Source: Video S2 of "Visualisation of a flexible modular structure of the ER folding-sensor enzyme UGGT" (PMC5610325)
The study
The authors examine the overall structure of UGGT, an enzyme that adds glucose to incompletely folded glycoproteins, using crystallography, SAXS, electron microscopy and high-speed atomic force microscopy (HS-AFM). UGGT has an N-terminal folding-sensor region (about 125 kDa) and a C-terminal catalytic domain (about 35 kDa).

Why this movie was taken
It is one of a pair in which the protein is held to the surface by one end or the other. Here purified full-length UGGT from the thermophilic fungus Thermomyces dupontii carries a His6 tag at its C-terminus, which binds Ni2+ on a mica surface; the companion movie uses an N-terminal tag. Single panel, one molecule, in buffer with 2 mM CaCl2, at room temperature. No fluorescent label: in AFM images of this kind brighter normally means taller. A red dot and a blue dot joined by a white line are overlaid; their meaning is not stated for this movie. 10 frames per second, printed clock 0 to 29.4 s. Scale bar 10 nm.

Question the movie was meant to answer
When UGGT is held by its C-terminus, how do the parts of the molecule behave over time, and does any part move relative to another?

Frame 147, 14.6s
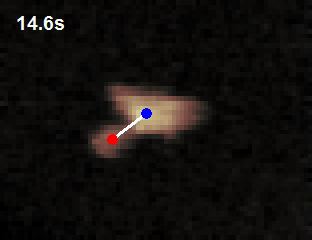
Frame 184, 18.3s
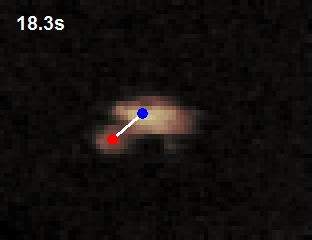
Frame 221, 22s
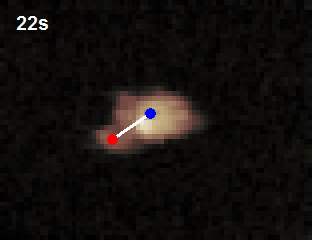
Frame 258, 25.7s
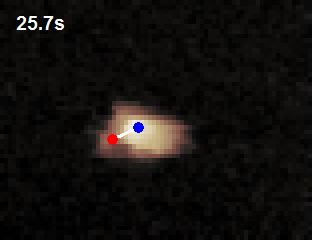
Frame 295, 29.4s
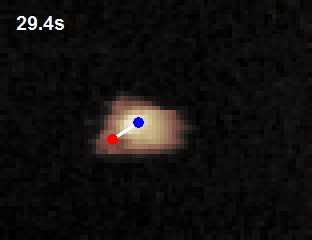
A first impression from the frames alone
UGGT stops wandering and enters a compact state lasting about 5 s. For the first 24 s the sensor's mark is usually 8-11 nm from the lobe and closeness lasts no more than about 0.2 s. From 24.1 s to the end it stays within about 7 nm with the outlines merged. That is far too long for the earlier free wandering, so the molecule probably gained contacts. Crystal structures of another fungal UGGT show the catalytic domain packed on the sensor (known from other work). The single molecule may therefore be re-docking into that closed form after being loosened. Re-adsorption to mica, a change in tip force or a blunter tip are alternatives. The movie ends before any exit, so reversibility is unknown.

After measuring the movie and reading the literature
Wobbling enzyme abruptly settles into a compact shape
In one recording of one molecule, after 24 seconds of loose wandering, a folding-sensor enzyme abruptly drew its two lobes together and stayed close and quiet for the last 5 seconds; what held them there is not shown.

UGGT checks whether glycoproteins are folded. Its large sensor region is linked to a small catalytic domain, and whether the two really separate is disputed: the source paper describes a mobile catalytic domain, later structural work a packed one. Here one molecule is held by the catalytic end while the large lobe wanders.

The tests that would name a cause (force, salt, surface, locked interface, more C-tagged molecules) cannot be run on this material, so what follows separates the event, which is seen, from its cause, which is not.

The event is real, once in one molecule. For 24 s the marks average 9-10 nm apart and visits under 7.1 nm last at most 0.2 s. From frame 242 to the end the mean is 5.8 nm. The blue dot is not needed: the bright-lobe centroid is about 4 nm closer, and within 8.5 nm in all 54 final frames against at most three in a row before. The outline shortens and its area fluctuation falls about fivefold. Change-points in distance and outline fall at frames 236-242, far beyond resampled earlier data. Area does not grow and edges do not clearly soften, so a blunter tip is very unlikely. Calming starts slightly before the closest approach, around frame 236.

Re-docking is only partly supported. New contacts are a fair inference, but the large lobe takes three positions, with line angles near 26, 79 and 42 degrees. I first read the lack of lobe rotation as evidence against a docked unit. A further check removed much of that force: the lobe's apparent axis does not follow the line angle earlier either, so scanning probably sets its shape.

The companion movie is the best guide. Tagged at the other end, that molecule also goes quiet late, but at 8.5 nm, and angle traces of 3 of 10 samples in Fig. S11, including this one, show later quiet stretches by eye. Quietening therefore does not require compaction. I lean to surface-assisted holding (about 45%) over docking (25%) and a force change (12%). Against my lean, the large lobe becomes about 8% brighter and nothing shows contact with mica. Against a force change, the small lobe's outer brightness does not rise overall and the background has no step, though its noise drifts gradually.

The paper pools distances for Samples 1-10 but I found no distance-time trace or mention of this switch. Compact and extended switching is known by HS-AFM in other two-domain enzymes. What remains is one unreported, unrepeated case of a known kind.

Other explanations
1. Re-docking into a closed, crystal-like form: about 25%. For: sudden, quiet, close, slightly taller; a substantial interface exists in C. thermophilum UGGT. Against: three positions, and line angle changes of about 50 and 35 degrees. Registration found only -8 degrees of lobe rotation across the first change, and recovered an imposed 52 degrees, but a check undercuts this: the lobe's apparent axis hardly follows the line angle at any time (r=0.16, slope 0.09 before; r=-0.32 after), so its image shape is probably dominated by scanning and the test cannot exclude a docked unit swinging on its tether.
2. Lower tip force or feedback change: about 12%. For: overall calming, jaggedness falls, core brightness up 8%, gradual noise drift. Against: small-lobe outer brightness does not rise overall (82.0, then 91.6, 78.9, 83.9), no background step at 242, and a closer mean position is not predicted. Force is not recorded.
3. Blunter tip: below 3% (area, edges; centroid moves about 4 nm).
4. Chance run of earlier wandering: below 3% within this trace; equilibrium frequency across molecules is unknown.
5. Overlay or registration error: about 5%. Outline measures agree, but the small lobe is poorly resolved once merged and there is no surface fiducial.
6. The small lobe partly being a sensor subdomain: about 7%, given PMC8024514's dispute of catalytic-domain detachment.

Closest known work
Nearest on this protein: PMC5610325 (source, opened): same movie, variable lobe positions, distance histogram; the late switch is not described.
PMC8024514 (opened, passages): C. thermophilum UGGT crystals and MD; tight 1,400 A2 catalytic/sensor interface and an argument that the T. dupontii negative-stain map needs no detachment. Same question; no single-molecule dwell data.
Nearest in behaviour: PMC13411425 (opened, passages): HS-AFM of LARGE1 and K4CP with compact and extended populations (3.5/5.3, 3.1/5.7 nm) and, for K4CP, repeated transitions. PMC7731963 (opened, passages): HS-AFM of APOBEC3G switching between globular and dumbbell forms, with lifetimes.
PMC7687155 (opened; only references matched). PMC5681550 (Cas9) and PMC9352907 (PDI) seen in search only. Roversi 2017 and Calles-Garcia 2017 known only through citing papers.
Left as new: one timed, sustained (at least 5.4 s) compact, quiet period in one C-tagged UGGT.

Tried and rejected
Rejected: tip blunting, chance run within this trace, dependence on the blue dot, repeated frames (none). Withdrawn: lobe rotation as evidence against docking, because the lobe axis does not track the line angle even before the change. Not excluded: mica adsorption, force change, docking. Not done: images simulated from a structure.

